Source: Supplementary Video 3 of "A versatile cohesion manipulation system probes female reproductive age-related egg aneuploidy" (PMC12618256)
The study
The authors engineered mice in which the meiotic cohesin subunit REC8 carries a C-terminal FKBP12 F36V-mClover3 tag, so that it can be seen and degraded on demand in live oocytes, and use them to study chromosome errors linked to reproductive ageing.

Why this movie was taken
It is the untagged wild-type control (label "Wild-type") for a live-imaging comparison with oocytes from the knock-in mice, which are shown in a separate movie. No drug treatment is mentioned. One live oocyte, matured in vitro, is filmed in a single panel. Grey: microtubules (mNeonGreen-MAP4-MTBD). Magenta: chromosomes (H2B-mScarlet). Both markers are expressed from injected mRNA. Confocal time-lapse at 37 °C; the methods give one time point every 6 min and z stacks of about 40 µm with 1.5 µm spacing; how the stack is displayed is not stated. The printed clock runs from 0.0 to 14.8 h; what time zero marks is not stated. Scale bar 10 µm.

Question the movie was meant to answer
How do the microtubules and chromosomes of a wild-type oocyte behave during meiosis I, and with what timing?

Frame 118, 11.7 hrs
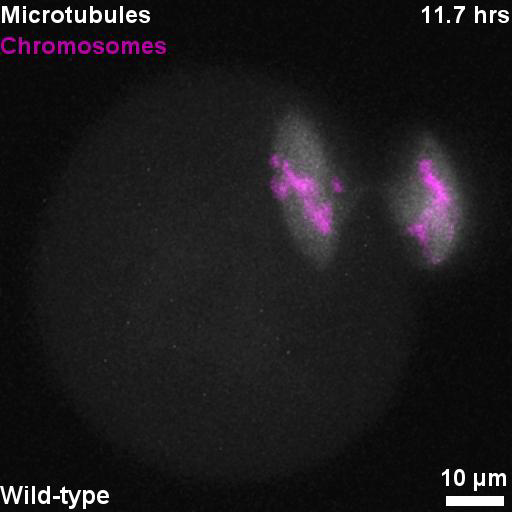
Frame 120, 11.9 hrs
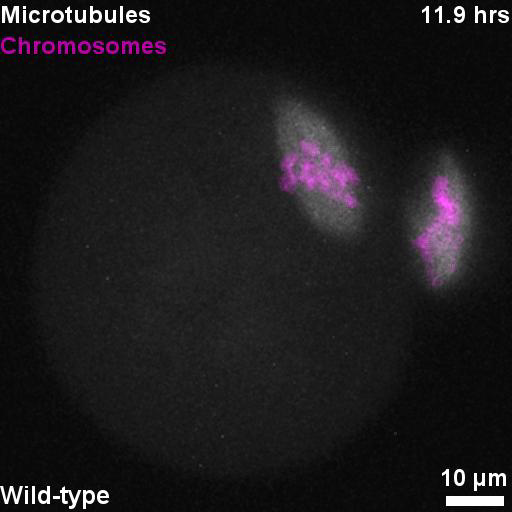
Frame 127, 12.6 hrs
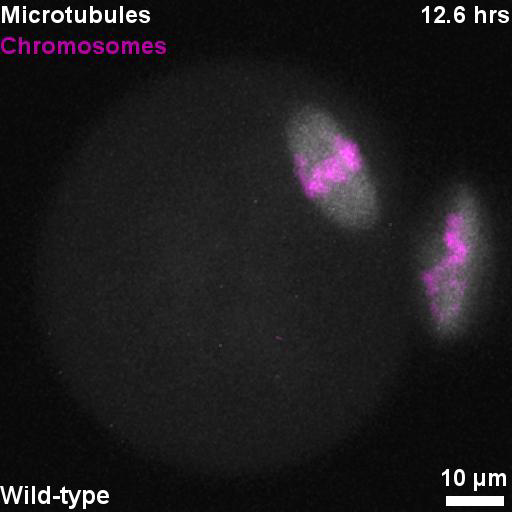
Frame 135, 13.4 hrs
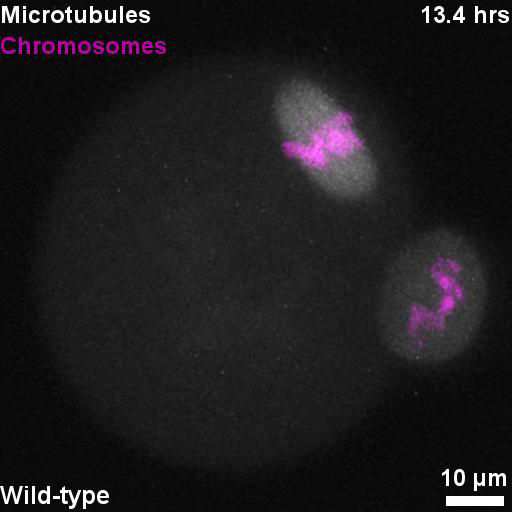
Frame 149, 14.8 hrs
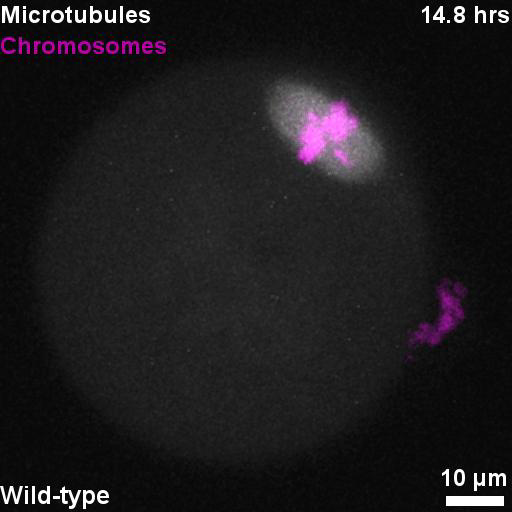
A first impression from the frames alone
The polar body loses its microtubule array within about six minutes, then swells and loses its soluble reporter while the oocyte beside it is unaffected. In the frames, a strong tapered array at 13.1 h is replaced by diffuse MAP4-MTBD at 13.4 h. The body stays round and visible at 13.5 h, and by 13.9 h only H2B-labelled chromosomes remain. My notes place the collapse between 13.3 and 13.4 h and the reporter loss between 13.7 and 13.8 h. Polar body degeneration is known, but this gives an ordered sequence: microtubule collapse, rounding and swelling, then leakage. The oocyte keeps its spindle, so the trigger stays inside one compartment. Calcium entry, ATP loss or a small membrane leak are guesses. The knock-in polar body kept its array, so this outcome is not fixed.

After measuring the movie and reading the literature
A polar body collapses, then loses its contents
In one normal mouse egg, the small sister cell made at the first division lost its microtubule array and became round within 6 minutes, and about 24 minutes later lost all its visible soluble reporter within another 6 minutes, while the egg's own spindle kept growing brighter; the cause was not tested.

This rests on one event in one polar body. The only other polar body filmed with the same markers (Video 4) did not collapse. Rupture and trigger need calcium, ATP and membrane-impermeant dyes and raw stacks, none of which exists here.

What is seen: after the first division the polar body keeps a microtubule array. Between 11.7 and 13.3 h its MAP4 region lengthens from 21.5 to 32.6 um at near-constant signal and draws out a tapered tip, while the oocyte spindle stays near 22.5 um. In Video 4 the polar-body array is also long and bends into a hook.

Between 13.3 and 13.4 h the array is gone and the body is round. Integrated projected signal falls 8%, while the bright tail and unevenness fall sharply: the reporter has spread through a body that still has an edge. Four frames later, between 13.7 and 13.8 h, all diffuse signal disappears and chromatin remains. The oocyte spindle and cytoplasm do not fall.

What goes against a clean sequence: array brightness had been drifting down before the collapse; MAP4 falls a further 6% over the round frames, and H2B falls 9% at the collapse and again before the final loss. A leak that began at the collapse is possible. Swelling fails: threshold area rises 11%, but ellipse fits disagree and the body slides under the oocyte. Rounding is secure.

Leaving the imaged depth is a poor explanation, since the diffuse body outlasts the array and the chromatin outlasts the body. Bleaching and frame artefacts do not fit the steady oocyte and background. The best reading is lytic degeneration, with array loss before loss of contents. Calcium entry, ATP loss and a leak remain guesses, as the reader said. Light damage is not excluded. A mechanical role for the bundle is weakened by the knock-in body, intact about 3.8 h after anaphase onset, past the about 3.1 h at which this one collapsed. One lost and one intact show no effect of genotype.

No passage on polar bodies was found in the source paper, and Extended Data Fig. 2A ends at anaphase I. Early degeneration of the mouse first polar body is already known (PMC9337984). What is left as new is the order and timing in one cell, with no open paper found that films it, in a limited search. I score it a new case of a known kind.

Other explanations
1. Body or array leaves the imaged depth: about 5%. For: depth about 40 um, projection unstated, no raw stack. Against: the diffuse body is visible just after the array goes, most signal is kept, and chromatin stays visible near the same place after the body vanishes.
2. Display or frame artefact, splice or bleaching: about 1%. Against: background, oocyte cytoplasm and frame differences are steady, oocyte spindle brightens.
3. Programmed array disassembly followed by separate lysis: about 10%. Against: the events are 24 min apart and no nucleus is seen.
4. A small leak from the start of the collapse, so that membrane damage came first: about 35% as the first step within the lytic reading. For: 8% MAP4 fall and 9% H2B fall at frame 135, further falls to frame 138. Against: most reporter stays until frame 138.
5. Light damage or reporter toxicity as trigger: about 30%, not excluded. For: 13 h of confocal imaging. Against: the oocyte is unaffected, and the knock-in polar body is intact about 3.8 h after anaphase onset (about 11.0 to 14.8 h), past the about 3.1 h at which this one collapsed.
6. Mechanical trigger from the lengthening bundle: about 8%. For: 21.5 to 32.6 um with a spike-like tip up to collapse. Against: the knock-in body also has a long hooked array and survives.
Items 4-6 are triggers within the main reading, so figures do not sum to one.

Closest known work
Nearest opened: PMC9337984 (matched passages) states that the mouse first polar body degenerates soon after extrusion, citing earlier work, and that the second may survive 3 days. Same: early spontaneous loss. Differs: no microtubule or leakage sequence in the passage read. Left as new: the order and timing in one polar body.
PMC3179692 (opened, matched passages) calls polar bodies destined for apoptosis or degeneration. Same: the expected fate. Differs: it studies extrusion mechanics.
PMC9774297 (abstract opening only): calcium-dependent non-apoptotic death of frog eggs with ATP depletion. Different cell; not a polar body.
PMC10987646 and PMC9754625 (abstract openings only): NINJ1 and plasma membrane rupture in other cells; framework only.
From memory, untested: microtubule loss on calcium entry and late membrane failure are standard features of necrosis.

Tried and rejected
Chromatin stillness as a death marker: motion drops after frame 139 (mostly 0.05-0.2 um per frame, two steps of about 0.5), and polar-body chromatin in Video 5 is equally still. But the knock-in polar body with an intact array is just as still (0.03-0.7 um, correlation about 0.99), so the test fails and H2B-only movies cannot be counted. Swelling by soft-ellipse fit: unstable (frame 134 failed, frame 137 an outlier). Grey-region area in Video 4 merged with the oocyte spindle in some frames and was not used. Soluble H2B in polar-body cytoplasm was too low to follow leakage in red. Nine literature searches found no live sequence of polar-body death; they cover titles and abstracts of open papers only.

